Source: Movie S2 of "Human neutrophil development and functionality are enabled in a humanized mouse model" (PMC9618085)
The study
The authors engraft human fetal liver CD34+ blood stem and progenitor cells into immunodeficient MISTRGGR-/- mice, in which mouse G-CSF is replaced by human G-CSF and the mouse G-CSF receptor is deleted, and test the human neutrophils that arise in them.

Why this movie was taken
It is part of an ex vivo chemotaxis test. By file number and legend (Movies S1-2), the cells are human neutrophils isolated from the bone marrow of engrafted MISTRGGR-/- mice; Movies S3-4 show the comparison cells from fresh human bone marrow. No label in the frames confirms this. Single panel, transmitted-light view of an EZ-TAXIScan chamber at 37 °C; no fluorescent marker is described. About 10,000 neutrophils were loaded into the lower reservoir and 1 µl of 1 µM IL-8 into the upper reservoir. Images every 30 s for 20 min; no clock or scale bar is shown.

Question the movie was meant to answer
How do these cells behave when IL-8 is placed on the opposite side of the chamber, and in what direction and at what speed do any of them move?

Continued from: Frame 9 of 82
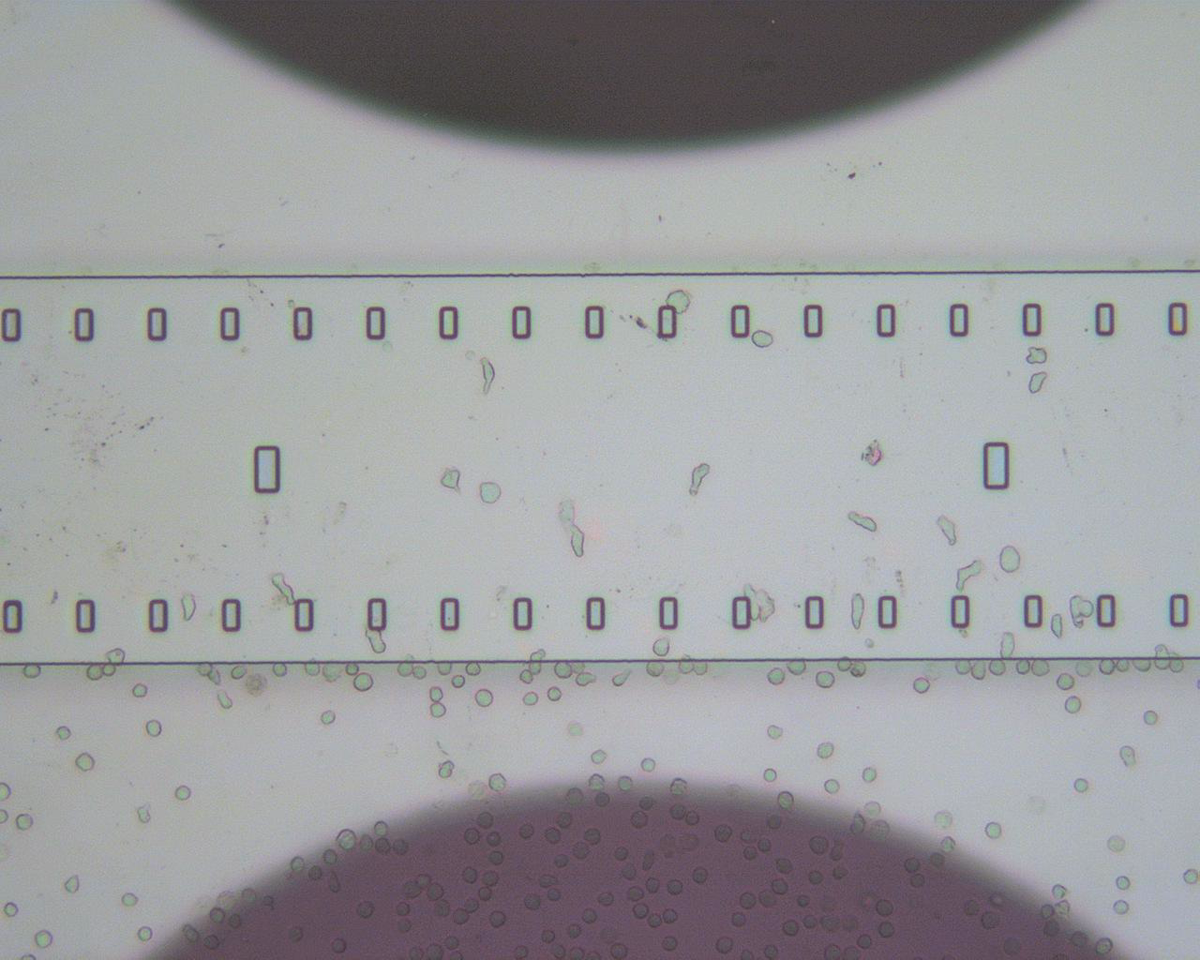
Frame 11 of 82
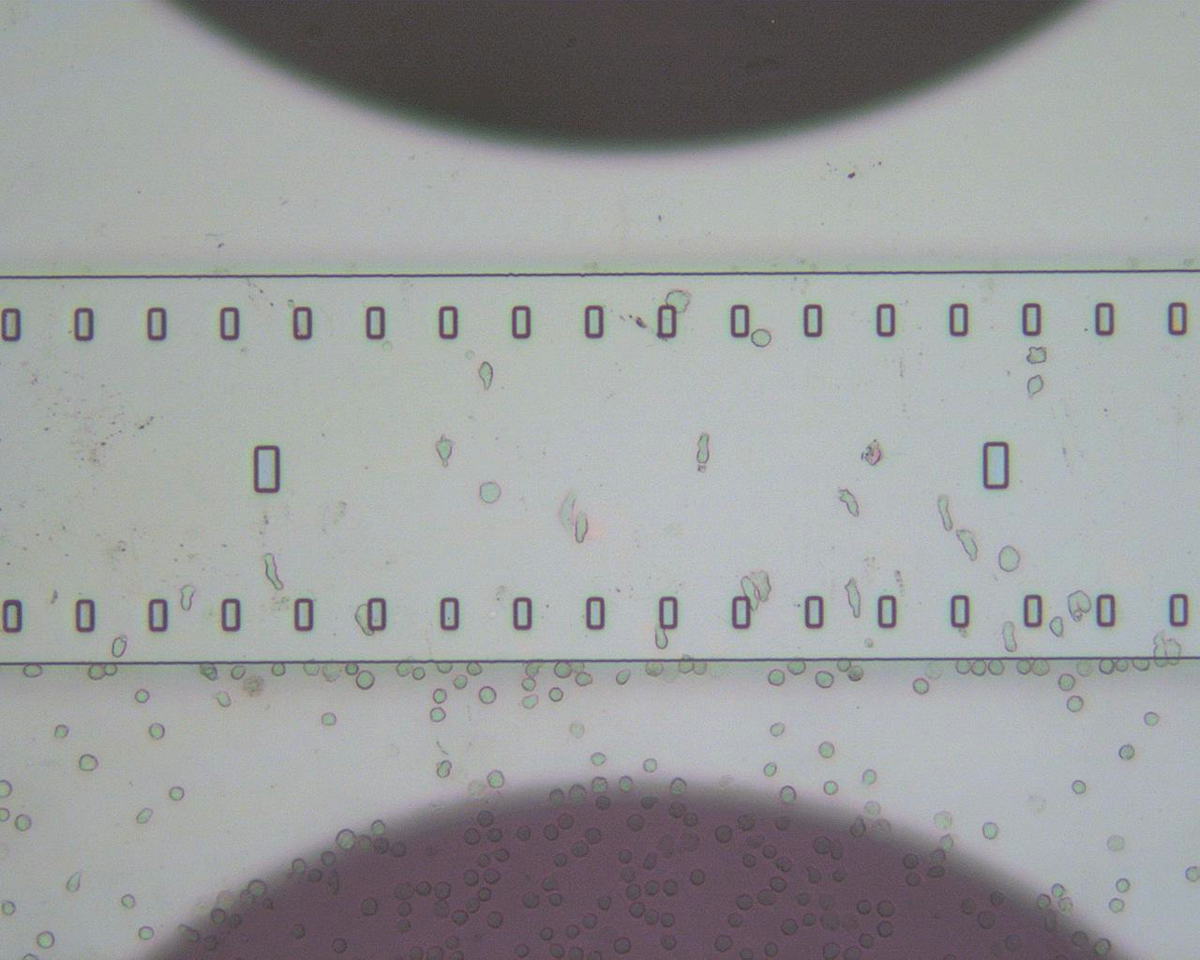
The neutrophils on the terrace regain direction after their pauses. The far-flank cell, which lay broadside, first swings its long axis back up-gradient, then advances obliquely with an irregular, probably ruffling front, about 15 µm/min on the assumed 260 µm terrace. Its sideways turn was therefore temporary, which fits continued gradient sensing better than a loss of response. The leader briefly becomes forked, then straightens into a slim cell with a knobbed rear, gaining about 18 µm/min. Competing protrusions probably resolved into one front. Its neighbour resumes at about 20 µm/min, so its slowing was also a pause.

Behind them, the cell that rounded a pillar straightens and nears the wedge-shaped cell, which lengthens but gains only about 10 µm/min.

Entry is mixed: two cells pull clear of the lip, another stretches inside with a thin rear, and a pair pushes in at the field's edge, but the waisted cell slips back entirely into the reservoir after at least 2.5 min astride the lip. This is the first clear reversal, so entry is not a one-way step. Near IL-8, one slender cell shortens into a teardrop without travelling, so shape change alone still does not carry these cells forward.

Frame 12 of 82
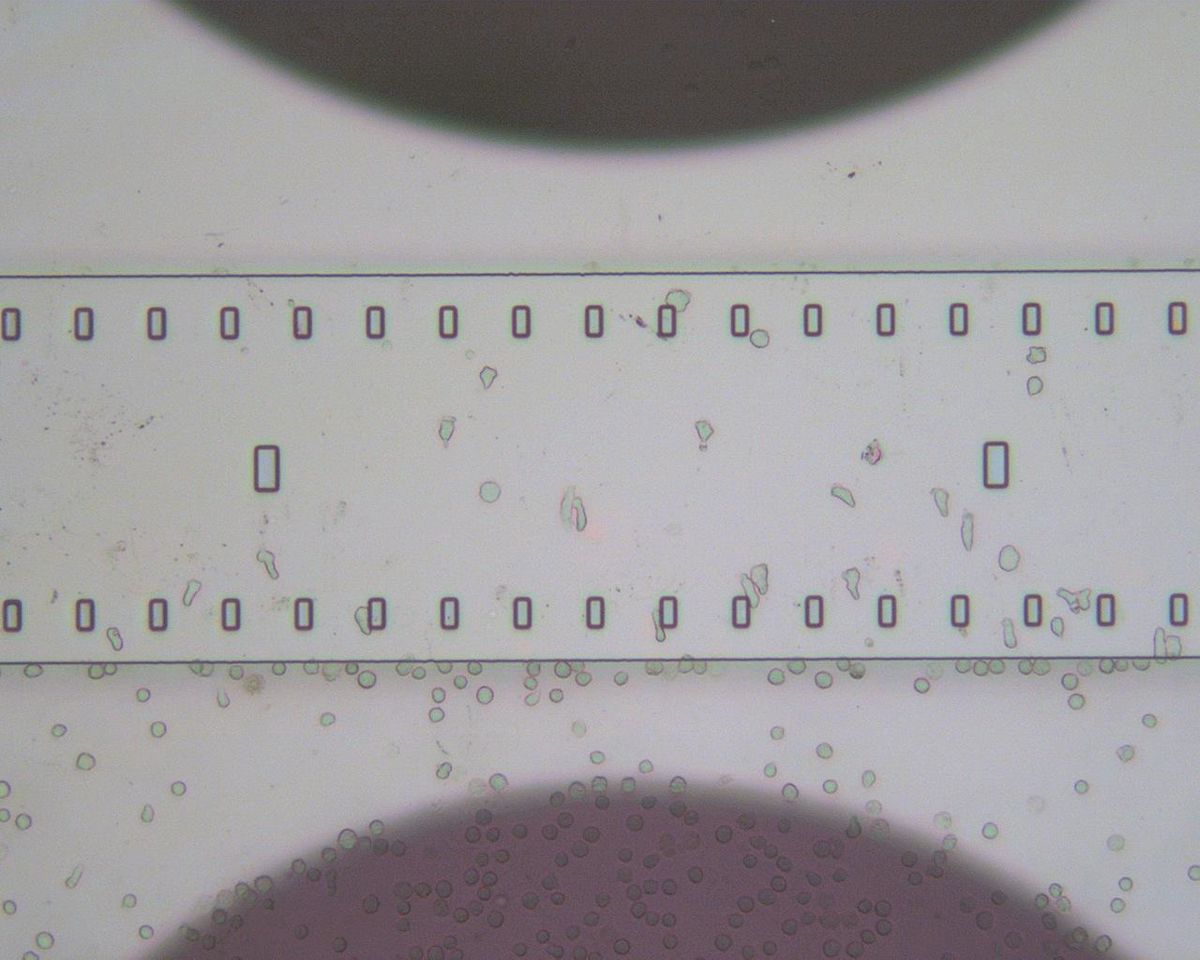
Rear retraction now dominates in the leading neutrophil: its knob and tapered rear move up about 14 µm while the front gains about 8 µm, turning a slim cell into a short, broad-fronted one. Its body therefore advances at about 25 µm/min (assuming a 260 µm terrace). This probably reflects myosin II contraction releasing rear adhesions while actin widens the front. Its neighbour gains at least as much, so both are in a fast phase.

Behind them, several cells advance about 16–20 µm/min. One slides past a pale, flattened cell that stays put, and another swings from oblique to up-gradient as it crawls. The far-flank cell turns partly broadside again and slows to about 10 µm/min, so its steering remains less steady.

Near the entrance, one cell thins and lengthens along a pillar. Two cells that have been pressed together since early in the recording begin to part, each extending its own front in a different direction while their rears still touch, so contact may be delaying both. No clear new entry occurs, the cell that slipped back has rounded up in the reservoir, and cells nearest IL-8 still do not travel.

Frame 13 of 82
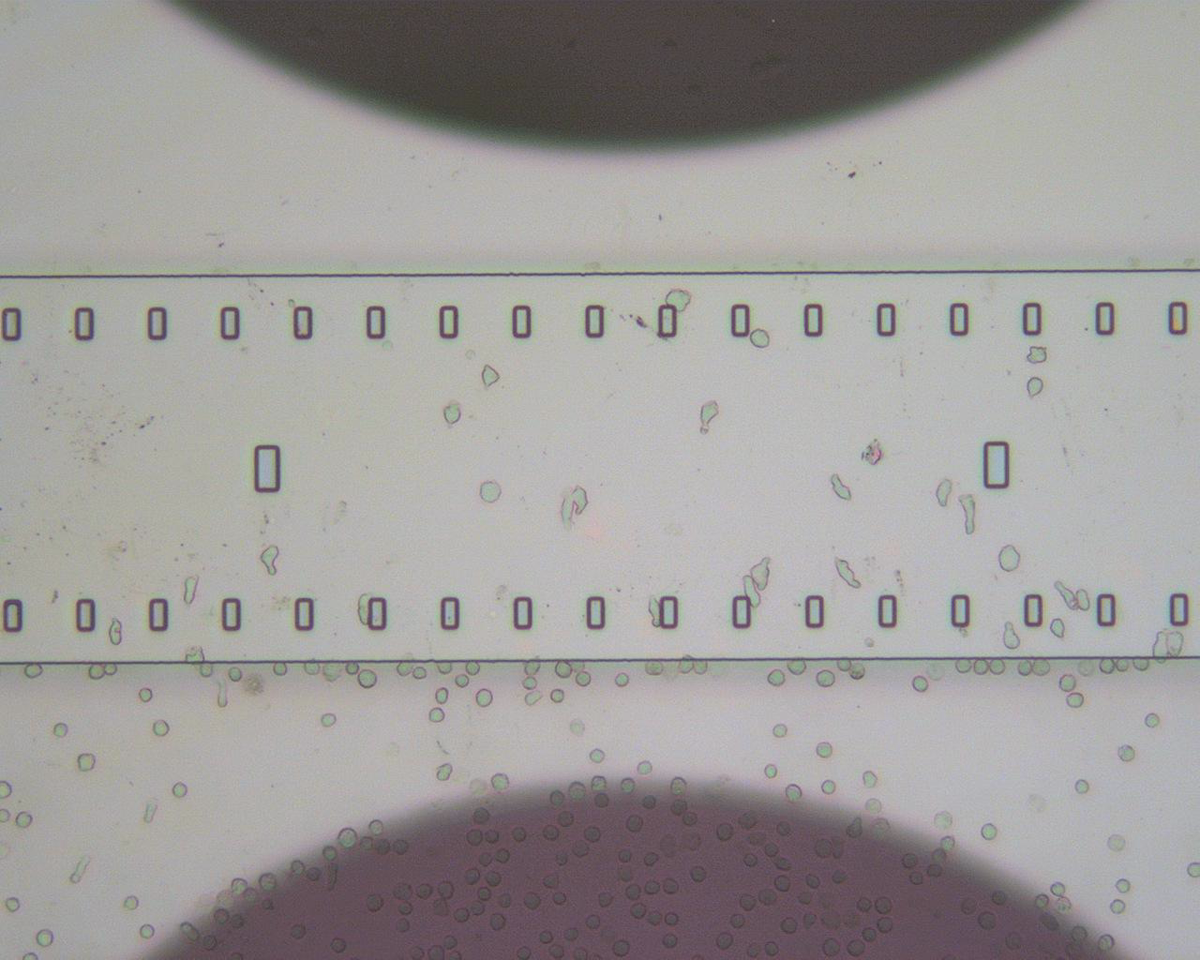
The two leading neutrophils continue their fast phase, each moving up-gradient at about 20–24 µm/min on the assumed 260 µm terrace, but by different shape changes. The leader stretches while its front and knobbed rear advance almost together, suggesting coupled protrusion and retraction. Its neighbour draws in its rear and becomes nearly round, probably through myosin II contraction.

Behind them, the far-flank cell turns its long axis more up-gradient while gaining only about 10 µm/min, so it is again correcting its course. In the pair near the large pillar, the rear cell spreads a broad front and advances about 22 µm/min, closing on its companion, which shortens and moves more slowly.

Near the entrance, the two touching cells separate further: one stretches obliquely up-gradient while the other stays rounder, so their responses differ despite sharing the same place. Another entrance cell becomes pear-shaped, its narrow end up-gradient, without advancing. One new cell pushes through the lip with an irregular front, although nothing projected there 30 s earlier, while cells nearest IL-8 still do not travel.

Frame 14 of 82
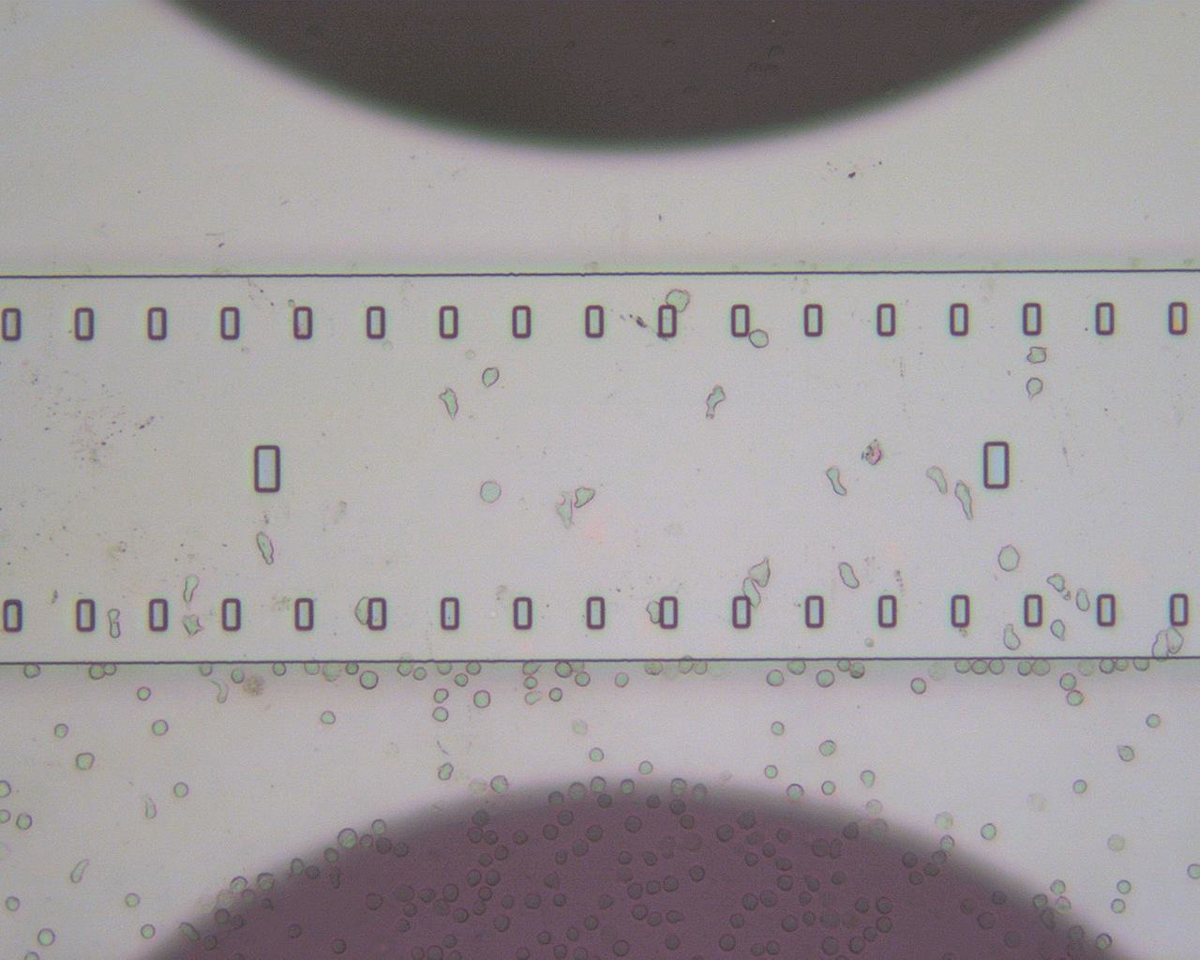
One neutrophil enters far more quickly than the others: the cell that was just pushing through the lip is now fully inside, irregular in outline and about 20 µm farther on, near the cell ahead of it. That is about 40 µm/min on the assumed 260 µm terrace, faster than any crawling cell so far. It took no more than a minute to get in, whereas several others straddled the lip for 1.5 min or longer, so the gap itself need not be slow; a more motile or more deformable cell may pass almost unhindered. Recoil after its nucleus cleared the edge is another possibility, and this interval cannot separate them.

The two leaders continue at about 17–23 µm/min. The first still drags its knobbed rear, while its neighbour re-extends from nearly round, as expected if protrusion follows retraction. By the large pillar, both cells of the pair now advance about 20 µm/min, so the slower one has sped up. Nearer the entrance, one cell shortens as it moves about 10 µm obliquely up-gradient, trailing small knobs, perhaps retraction remnants.

Another draws in its pointed front and thickens without travelling, so some protrusions fail. Cells nearest IL-8 remain in place.

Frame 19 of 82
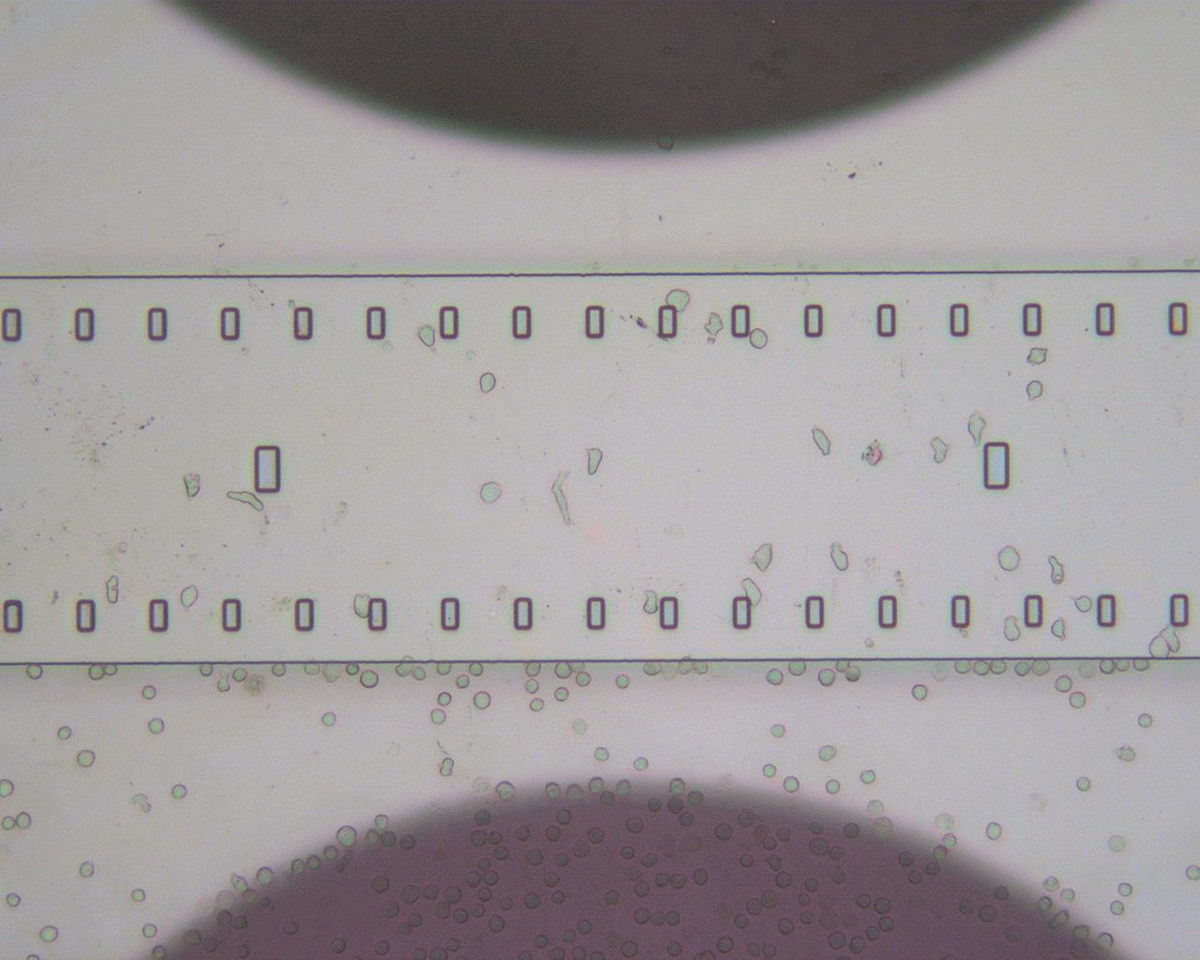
The newest entrant is now the fastest neutrophil on the terrace. It overtakes the cell that entered before it, changes shape in every image and covers about 93 µm in 2.5 min, roughly 37 µm/min on the assumed 260 µm terrace. Its quick entry was therefore not just recoil from the gap but the start of a sustained run. It draws level with an earlier entrant that has reached the left large pillar and turned broadside beneath it, probably deflected by the obstacle.

The two leaders have crawled into the zone nearest IL-8 at about 20 µm/min. The first holds this pace while its front narrows, forks and broadens, so its protrusion and retraction stay balanced. Both pass cells that have not travelled since recording began. IL-8 there therefore does not stop every cell, which makes an intrinsic defect or low responsiveness likelier for the stationary ones than general desensitisation.

By the right large pillar, one cell squeezes along its wall, pulls free and overtakes its companion (about 19 versus 8 µm/min). The far-flank cell that had twice turned broadside now climbs steadily at about 11 µm/min. The pale, flattened cell stretches into a long, thin form with little travel. Many entrance cells manage under 10 µm/min, and no new entry is clear.

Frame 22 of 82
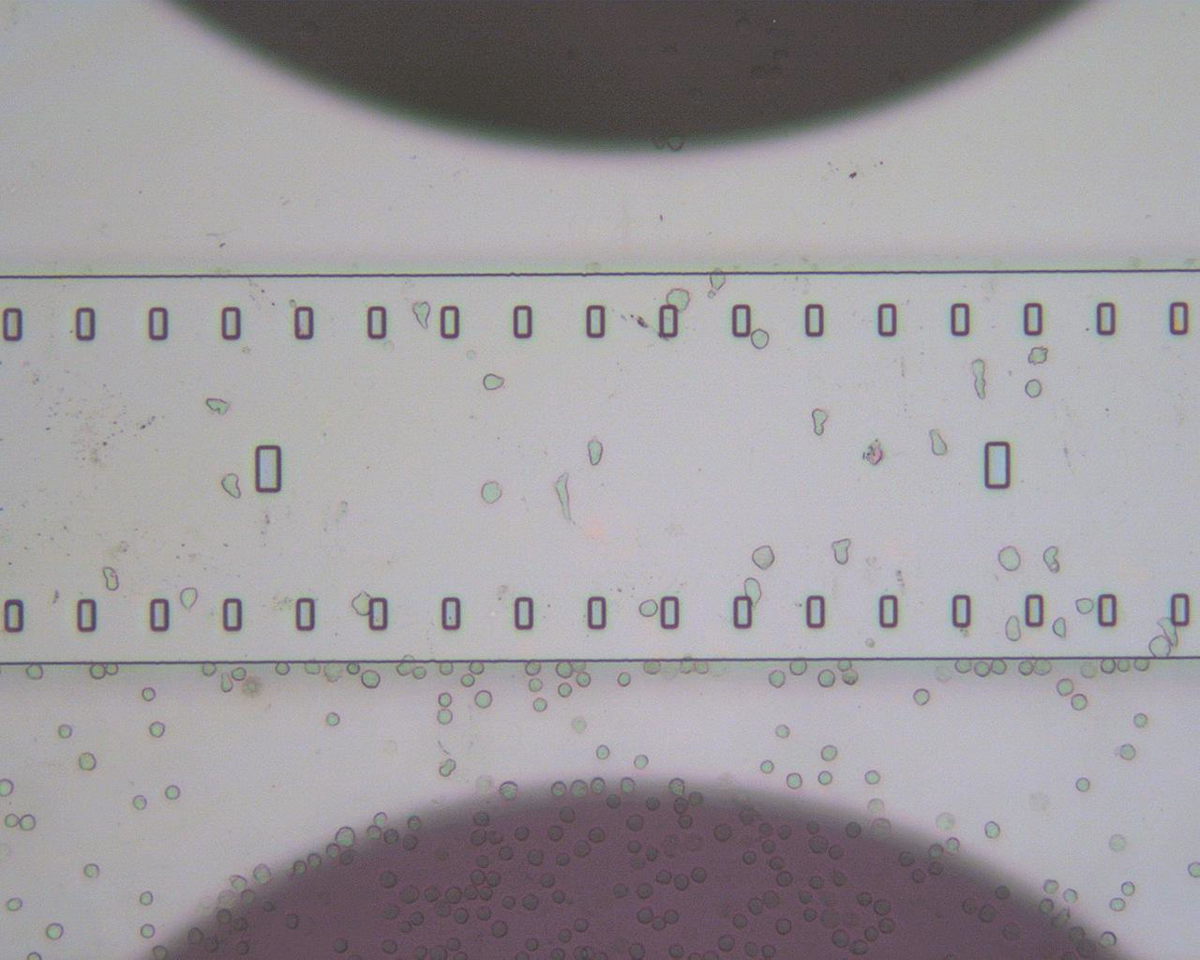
The leading neutrophil has now reached the IL-8-side lip and pushes its broad front across the boundary, its knobbed rear still trailing on the terrace. It averages about 18–20 µm/min on the assumed 260 µm terrace. The other cell passing the upper pillars manages only about 10 µm/min and narrows its rear.

Beside the left large pillar, the late entrant now overtakes, climbing at about 35 µm/min with a slight turn around the pillar. It has held this pace since it came through the entrance and changes shape often, which fits rapid protrusion coupled to retraction. The cell it passes slides sideways clear of the pillar, shortens and stalls, so it probably has yet to rebuild a stable front. The leading cell at the other large pillar stretches and gains about 22 µm/min, leaving its slower companion behind. The far-flank cell continues up-gradient at about 8–9 µm/min.

Near the entrance, one cell bends, swings broadside and then realigns with little travel, while another rounds up. No clear new entry occurs, so later recruitment remains weak despite continued responses among motile cells.

